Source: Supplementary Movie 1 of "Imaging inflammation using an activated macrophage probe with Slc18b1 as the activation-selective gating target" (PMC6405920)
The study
The authors screen a library of fluorescent compounds on cultured macrophages, choose a green acridine-based compound called CDg16, and test which cells it stains, in culture and in mice, and how it gets into them.

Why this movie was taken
It follows the probe in living cells during activation. Mouse Raw264.7 macrophages were given lipopolysaccharide (LPS, 100 ng/mL) and interferon-gamma (20 ng/mL), a treatment used to activate them to the M1 state, together with CDg16 (1 µM), all at the same time. The probe was not washed out. The large panel, labelled CDg16, shows green probe fluorescence; the small inset at lower right, labelled Phase Contrast, shows cell shape. The same position was imaged every 30 min for 36 h on a time-lapse microscope. A small scale bar is at lower left, but its label is hard to read. No untreated control is shown in the frames seen.

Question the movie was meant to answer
Does CDg16 fluorescence in the cells change during LPS and interferon-gamma treatment, when and where, and how do the cells look and behave meanwhile?

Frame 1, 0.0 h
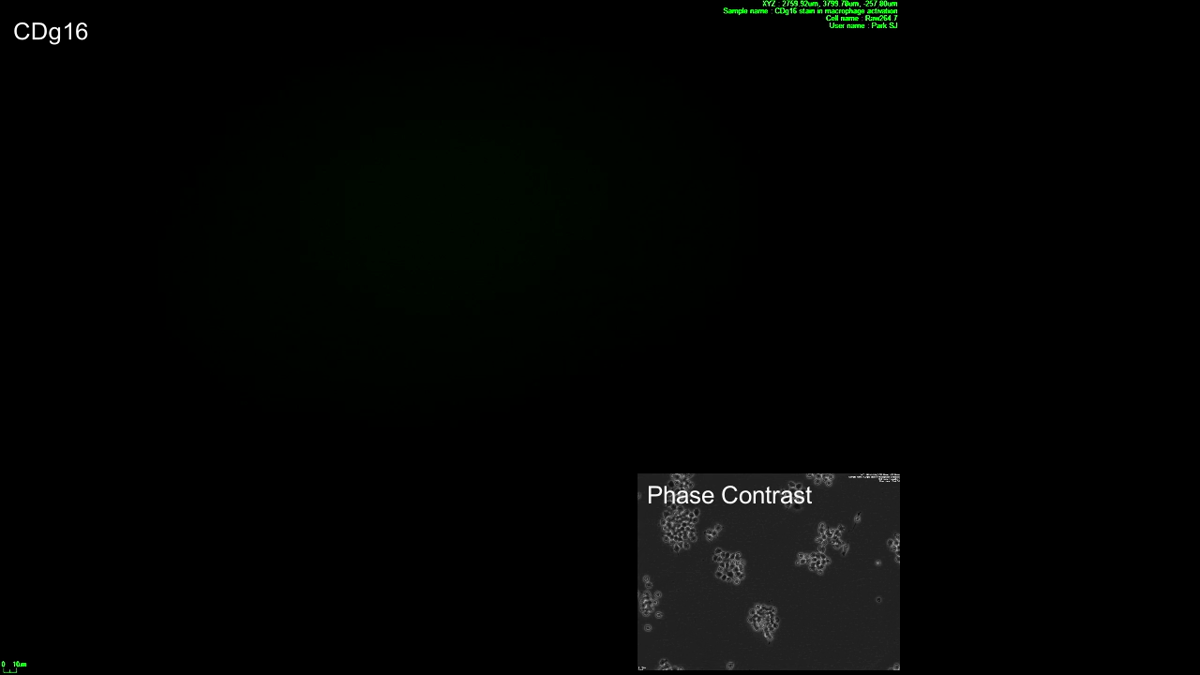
Raw264.7 cells are a mouse macrophage line that senses danger through surface receptors. In macrophages generally, LPS acts through TLR4 to drive NF-κB signalling, while interferon-gamma acts through its own receptor and JAK-STAT1. Together they switch on inflammatory genes such as iNOS and cytokines over hours, and cells often slow their division, enlarge and spread as metabolism, endocytosis and lysosomes are remodelled. CDg16 is a small molecule, not a gene reporter, so its signal reports how much probe a cell holds and how brightly it fluoresces there. It could enter by diffusion, through a transporter or by endocytosis, and an acridine-based, probably basic dye might be trapped in acidic compartments. Because probe and stimuli arrive together and stay, a later rise could reflect activation, slow loading or both, and no untreated control separates them here.

At the start the macrophages look unactivated: they sit in compact islands of small, rounded cells, with a few singles and wide bare substrate between them. The CDg16 image is almost black, medium included, with only a faint glow that does not follow the cells. Medium carrying the probe should itself fluoresce, so this image was probably taken before the probe had mixed in or with little excitation. It cannot show that the macrophages were empty and is not a usable zero.

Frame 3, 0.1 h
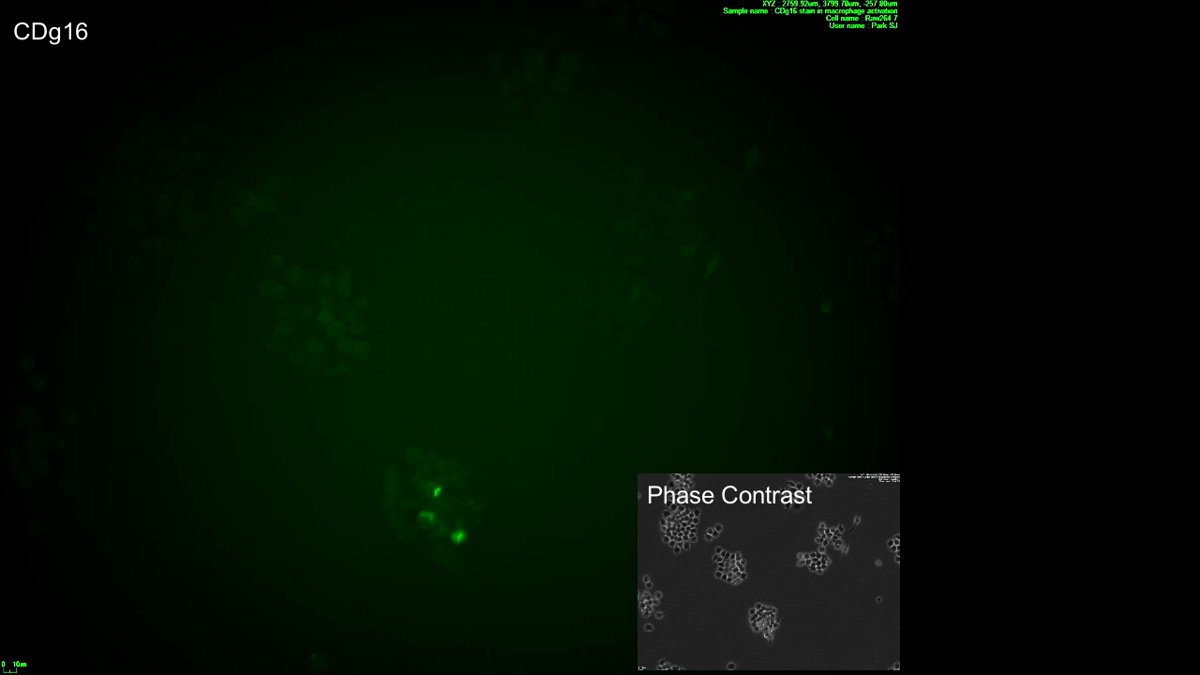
The macrophages already carry a little CDg16. Cells in several islands now show faintly above the medium, with roughly even, whole-cell staining. The cell-free background has jumped about tenfold from near black in this one step, so probe mixing into the medium, or excitation that was low before, accounts for much of the change, and when cells began to stain cannot be dated. Staining this early, one imaging step in (about 20 min if the movie's images span 36 h evenly), more likely reflects initial entry and binding than the inflammatory gene programme, which in macrophages generally takes hours to build.

Loading is uneven: in one island, three small, intense spots, one crescent-like, far outshine the neighbouring cells. All those cells meet the same medium, so the difference is probably local. Damaged cells, engulfed debris, condensed chromatin or probe aggregates are all possible, and nothing yet shows that these cells are activated.

Most macrophages remain rounded and clustered. One cell just outside an island, which already trailed a thin process in the first image, is now more spindle-shaped, showing motility rather than general M1-type spreading.

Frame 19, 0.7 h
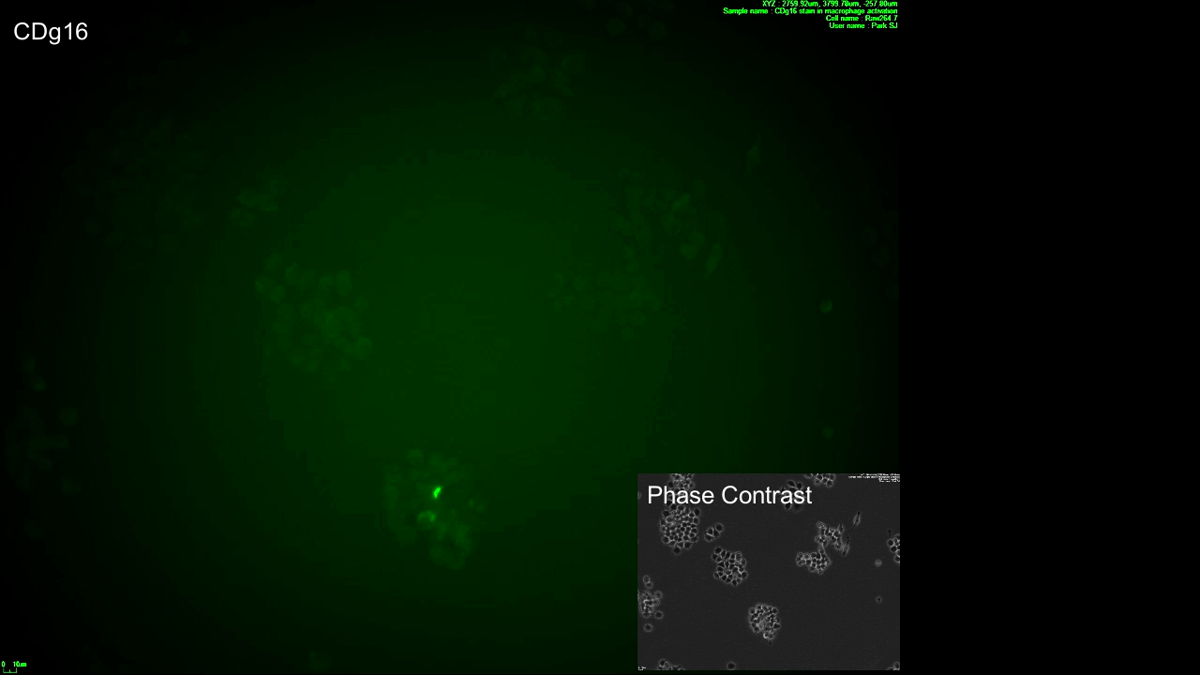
The macrophages hold CDg16 only at a low level. Their whole-cell staining is slightly brighter than before, but the cell-free background has risen as much or more, so contrast with the medium has hardly improved and a real gain in cell content cannot be claimed. A brief dip in cell contrast midway shows how weak this early signal is.

The few intense spots behave separately. One is lost within the first image step and leaves a wider, dim patch in its place; the crescent fades until it partly outlines a rounder, dimmer body; and the third stays bright. Such quick, local loss argues against a stable, activation-driven store of probe. A compact cell loosening, debris drifting off, or a damaged cell losing dye or leaving focus could each do this.

The islands remain compact and rounded. The outlying spindle-shaped cell still keeps its thin process toward the neighbouring island, so it is polarised but has hardly moved. No M1-type spreading is apparent, as expected before much inflammatory remodelling.

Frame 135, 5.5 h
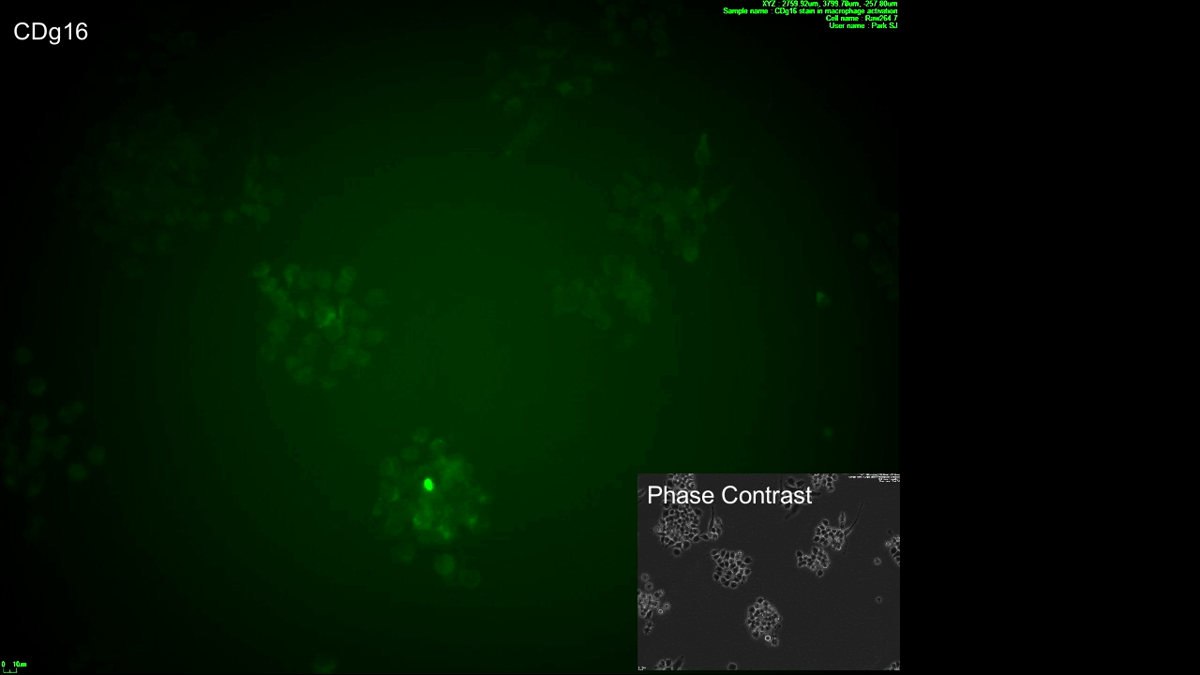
The macrophages are now accumulating CDg16. Cell staining above the medium nearly doubles over the interval, most of it in the first 2 h, when the medium also brightens to a peak near 1.7 h. After that the medium slowly dims while the cells keep gaining, more gradually, so a brighter background cannot explain the later rise. The gain is clearest in the two central islands; weaker staining toward the edges may partly reflect uneven illumination. A fast phase followed by a slow one fits dye entry and binding, then transporter or endocytic uptake or gradual trapping inside cells. Early activation could contribute, since LPS and interferon-gamma responses are generally under way by now, but slow dye equilibration fits too.

Neighbouring cells differ, and some hold brighter patches rather than even staining, suggesting concentration in part of the cell, though organelles are not resolved. The intense spot persists, becoming rounder and changing orientation, perhaps debris or a dying cell held among its neighbours. The crescent reshapes and merges into patchy staining.

Islands loosen slightly, and spindle-shaped cells move and extend long processes, but most cells stay round. A few phase-bright round cells could be dividing or detaching.

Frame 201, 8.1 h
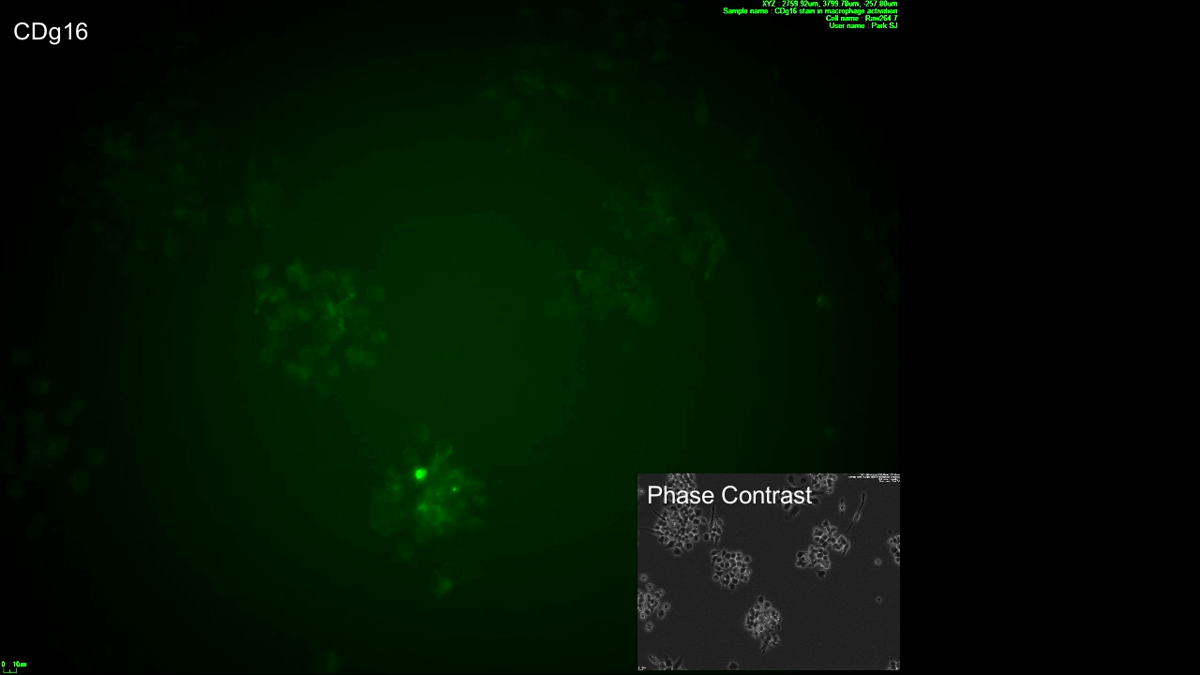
The macrophages stop gaining CDg16 for now, but they do not clearly lose it. Staining climbs until about 7 h, then cells and medium dim together by a similar fraction, roughly a tenth to a seventh in the central islands. A shared drop points to weaker excitation, a focus change or less probe in the medium rather than to cells releasing dye. Within this weaker light, staining is becoming more concentrated. From about 6.4 h, cells in the lower central island show small bright points above diffuse staining. One persists to the end while others come and go; by 8.1 h the neighbouring island has short, thin bright streaks. Dye gathering in endosomes or lysosomes could make the points, and thin processes or folded cell edges the streaks, but neither is resolved.

The intense body turns less compact, then shifts toward the island's margin, perhaps debris or a dying cell being carried by moving neighbours.

Motility is increasing: an elongated cell now lies apart from the upper right island, and cells trail from the lower one, where the phase-bright round cell is no longer seen. Most remain clustered, so this could be early activation or ordinary migration.

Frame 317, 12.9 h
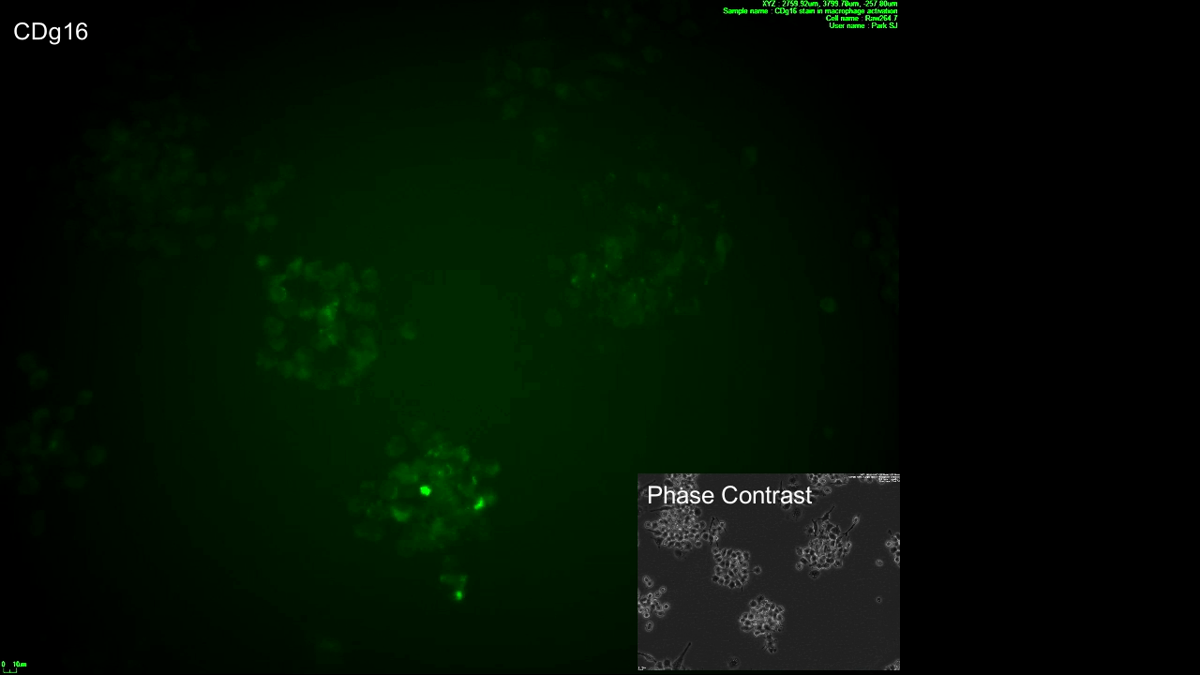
The macrophages have resumed accumulating CDg16, now increasingly in concentrated patches. From about 10.5 h, cells in the central islands stand out more while the medium dims slightly, so retention inside cells is rising. The right-hand island, previously diffuse, gains scattered bright points. This fits trapping in endosomes or lysosomes, perhaps aided by activation, though slow loading remains possible.

Some cells gain far more than their neighbours. In the lower island, a patch at the margin grows intense between 11.3 and 12.9 h, and a cell trailing below the island condenses its diffuse stain into a compact spot. Strong uptake, engulfed debris or early death could each explain this. The older intense body persists, now deeper among the cells.

The earlier loosening has not led to dispersal: the two right-hand groups merge and the islands round up, suggesting cell–cell adhesion still dominates. A few cells keep long processes, but most are round, without general M1-type spreading.

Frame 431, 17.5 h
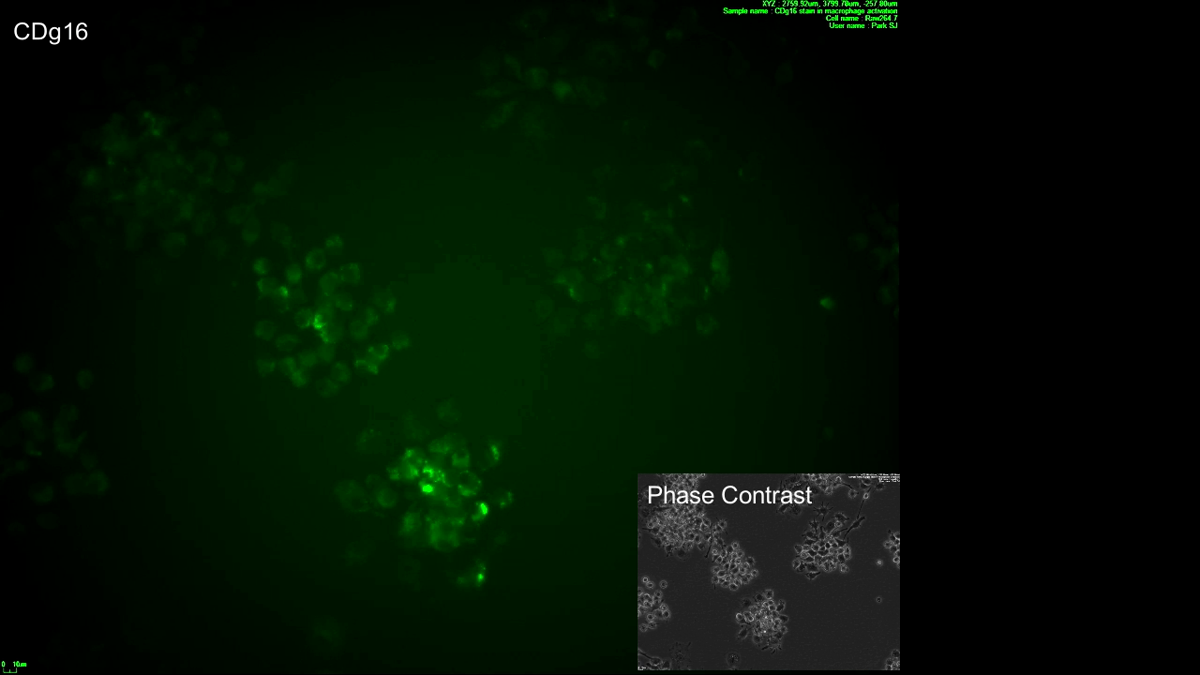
The macrophages are now concentrating CDg16 faster, in discrete parts of the cell. The gain is steady through the interval, about 40% in the central islands by 16 h, and then quickens in the lower island, while the medium stays level; by 17.5 h signal over the field is up by about 60%. The area the cells cover grows by only about a sixth, so more probe is being held per cell area, not just by more or larger cells. Many cells show bright rims or crescents around a darker centre, probably cytoplasm around a nucleus that takes up little probe. Together with clustered points, this favours endosomes or lysosomes over DNA binding. The timing suits activation-driven remodelling of uptake or acidic compartments, but slow loading still fits.

The gain is no longer confined to a few bodies: patches intensify across the two central islands, the upper-left island gains bright points, and a lone cell at right brightens. The long-lived intense bodies persist, so they remain a poor guide to activation.

Islands loosen again, with rim cells spreading outward and some in the top group elongating, perhaps early M1-type spreading. Most cells remain clustered.

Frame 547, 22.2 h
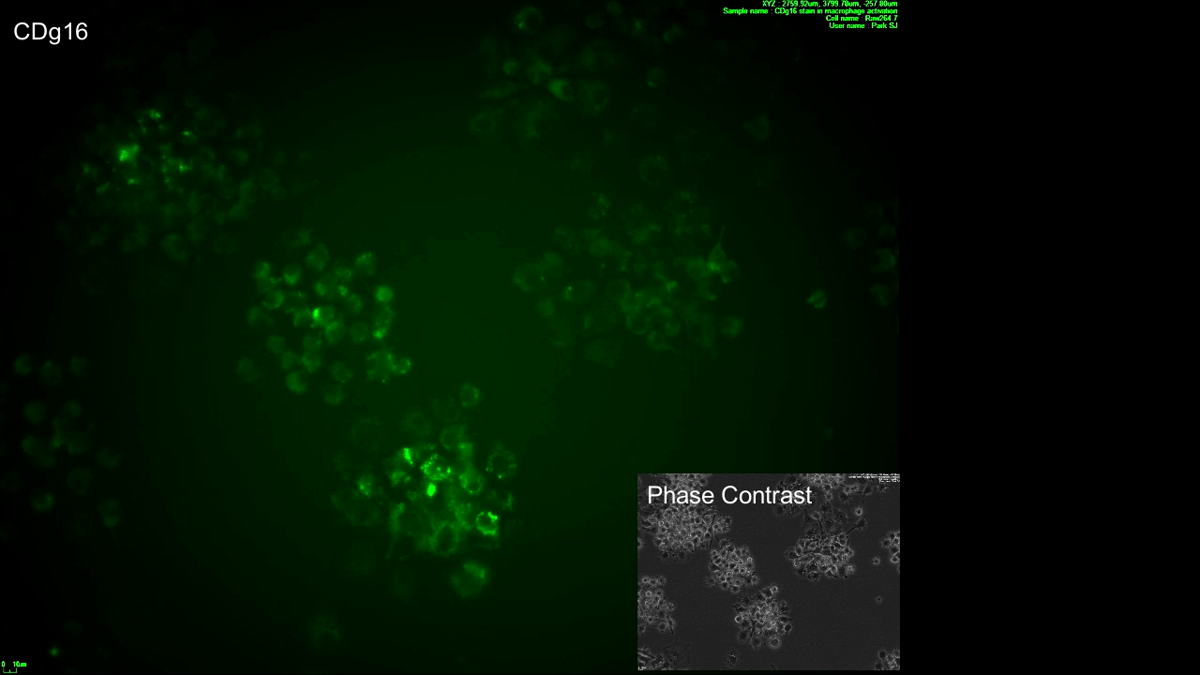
The macrophages are now packing CDg16 into many vesicle-like points around the nucleus, and some are enlarging. In the lower island, the intense marginal patch opens by about 20 h into a ring of points around a dark centre, and a neighbouring cell forms a similar, fainter ring. This pattern strengthens the case for endosomes or lysosomes, though no organelle marker confirms it. Flattening probably helps reveal the points, but content rises too: signal over the field gains more than a third while the area covered by cells grows by about a sixth.

The cell trailing below the island spreads from a small wedge into a large, round cell; by about 20 h its bright spot sits within a ring of points, and by 22.2 h it has given way to broader staining. That weakens the earlier suggestion that it was dying. The older intense body persists unchanged in character.

Gain remains uneven: the upper-left island gains most, about 60%, with bright points by about 18.6 h that strengthen from 20.6 h, while the right-hand island shows only scattered faint points and rings as it spreads. Larger cells and loosening rims fit M1-type remodelling. In other macrophages LPS enlarges the endo-lysosomal compartment and its holding capacity (PMC6913987), but without a control, slow loading and ordinary spreading remain possible.

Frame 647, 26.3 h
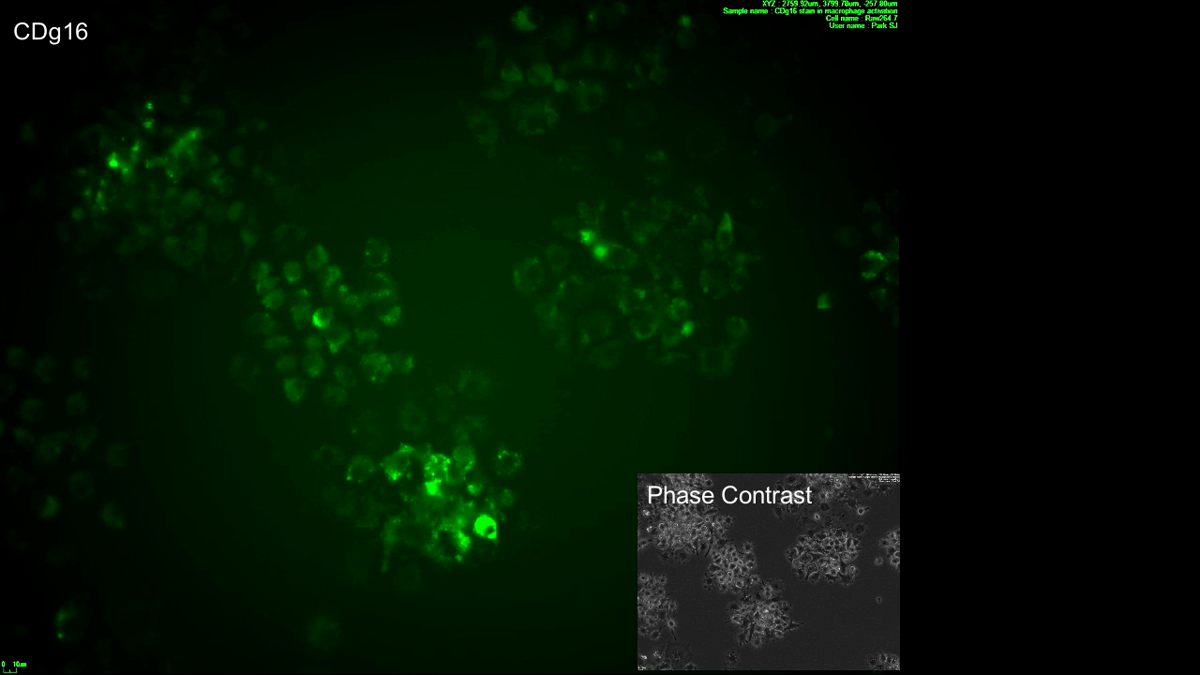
The macrophages continue to accumulate CDg16 in vesicle-like compartments, but a few cells now retain far more than the rest. The cell at the lower island's margin changes most: its ring of points breaks into patches, then between about 24.3 and 25.0 h it becomes intensely filled. By 26.3 h it is compact and rounded, with a small dark centre. Its total signal about doubles, even though its brightest parts exceed the display range, so vesicles crowding as the cell contracts are not enough. Heavy uptake, a dying cell letting in or unquenching dye, or overlap with a second loaded cell could each add to it. Medium brightness is steady, so the change is within the cell.

Nearby flatter cells keep stable rings of points around dark centres, consistent with long-lived endosomes or lysosomes. The right-hand island, mostly diffuse before, gains two bright bodies and more rings and points, whereas a bright body in the top group flares around 24 h and then fades. Islands broaden and their gaps narrow, fitting spreading or growth, though M1 remodelling remains unproven.

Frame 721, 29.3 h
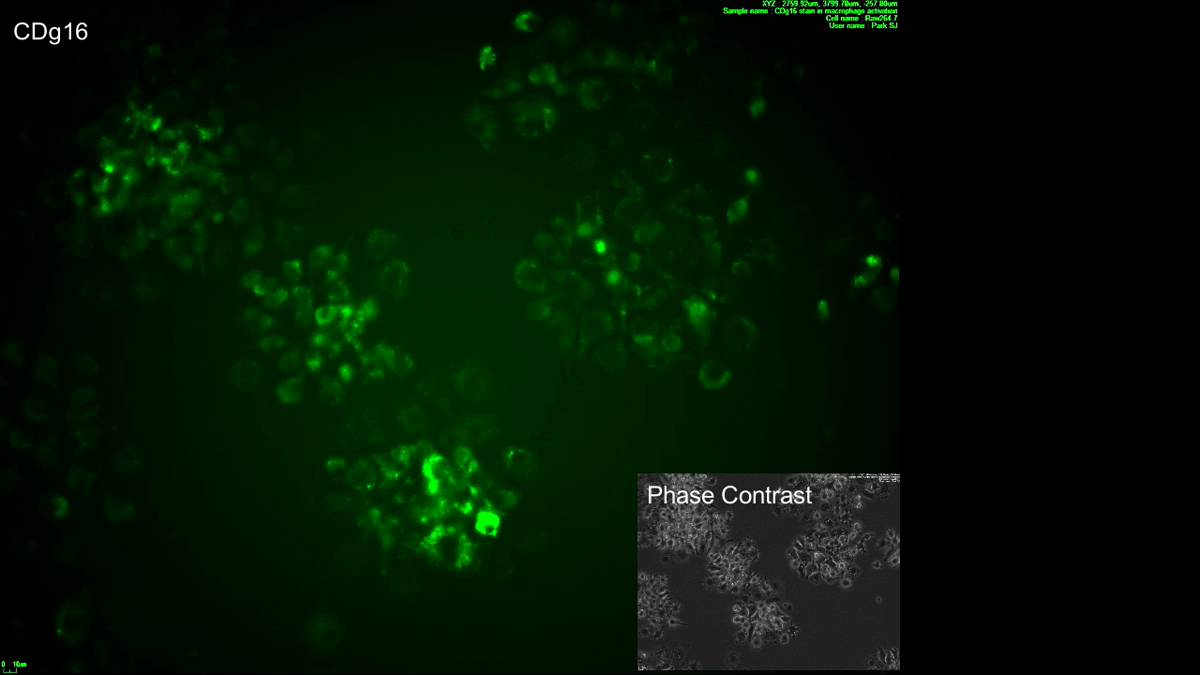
The macrophages are still accumulating CDg16 in perinuclear, vesicle-like compartments, and more cells now hold them as dense clusters. Signal over the field rises by nearly a fifth in 3 h, most in the upper-left and left central islands. In the lower island, a cell's ring of points merges into a thick bright crescent by about 28.8 h, while a larger ring nearby stays open until about 28.8 h, then becomes patchier as its brightest side shifts around the dark centre. Endosomes or lysosomes crowding or fusing beside the nucleus could do this, as could cells rounding and piling up.

The intensely filled marginal cell changes outline but keeps its dye and dark centre for the whole 3 h. That argues against rapid membrane rupture, though not against slower death.

Strong retention also spreads in the left central island, where a cluster of bright cells builds from about 27.3 h as an earlier bright crescent dims. Medium brightness stays about level. In the right-hand island, one bright body loosens and fades while its partner stays compact; from about 28.7 h a third cell, below them, rounds up and brightens. Cells move outward along the island's margin. Migration is clear; M1-driven uptake remains plausible but unproven without a control.

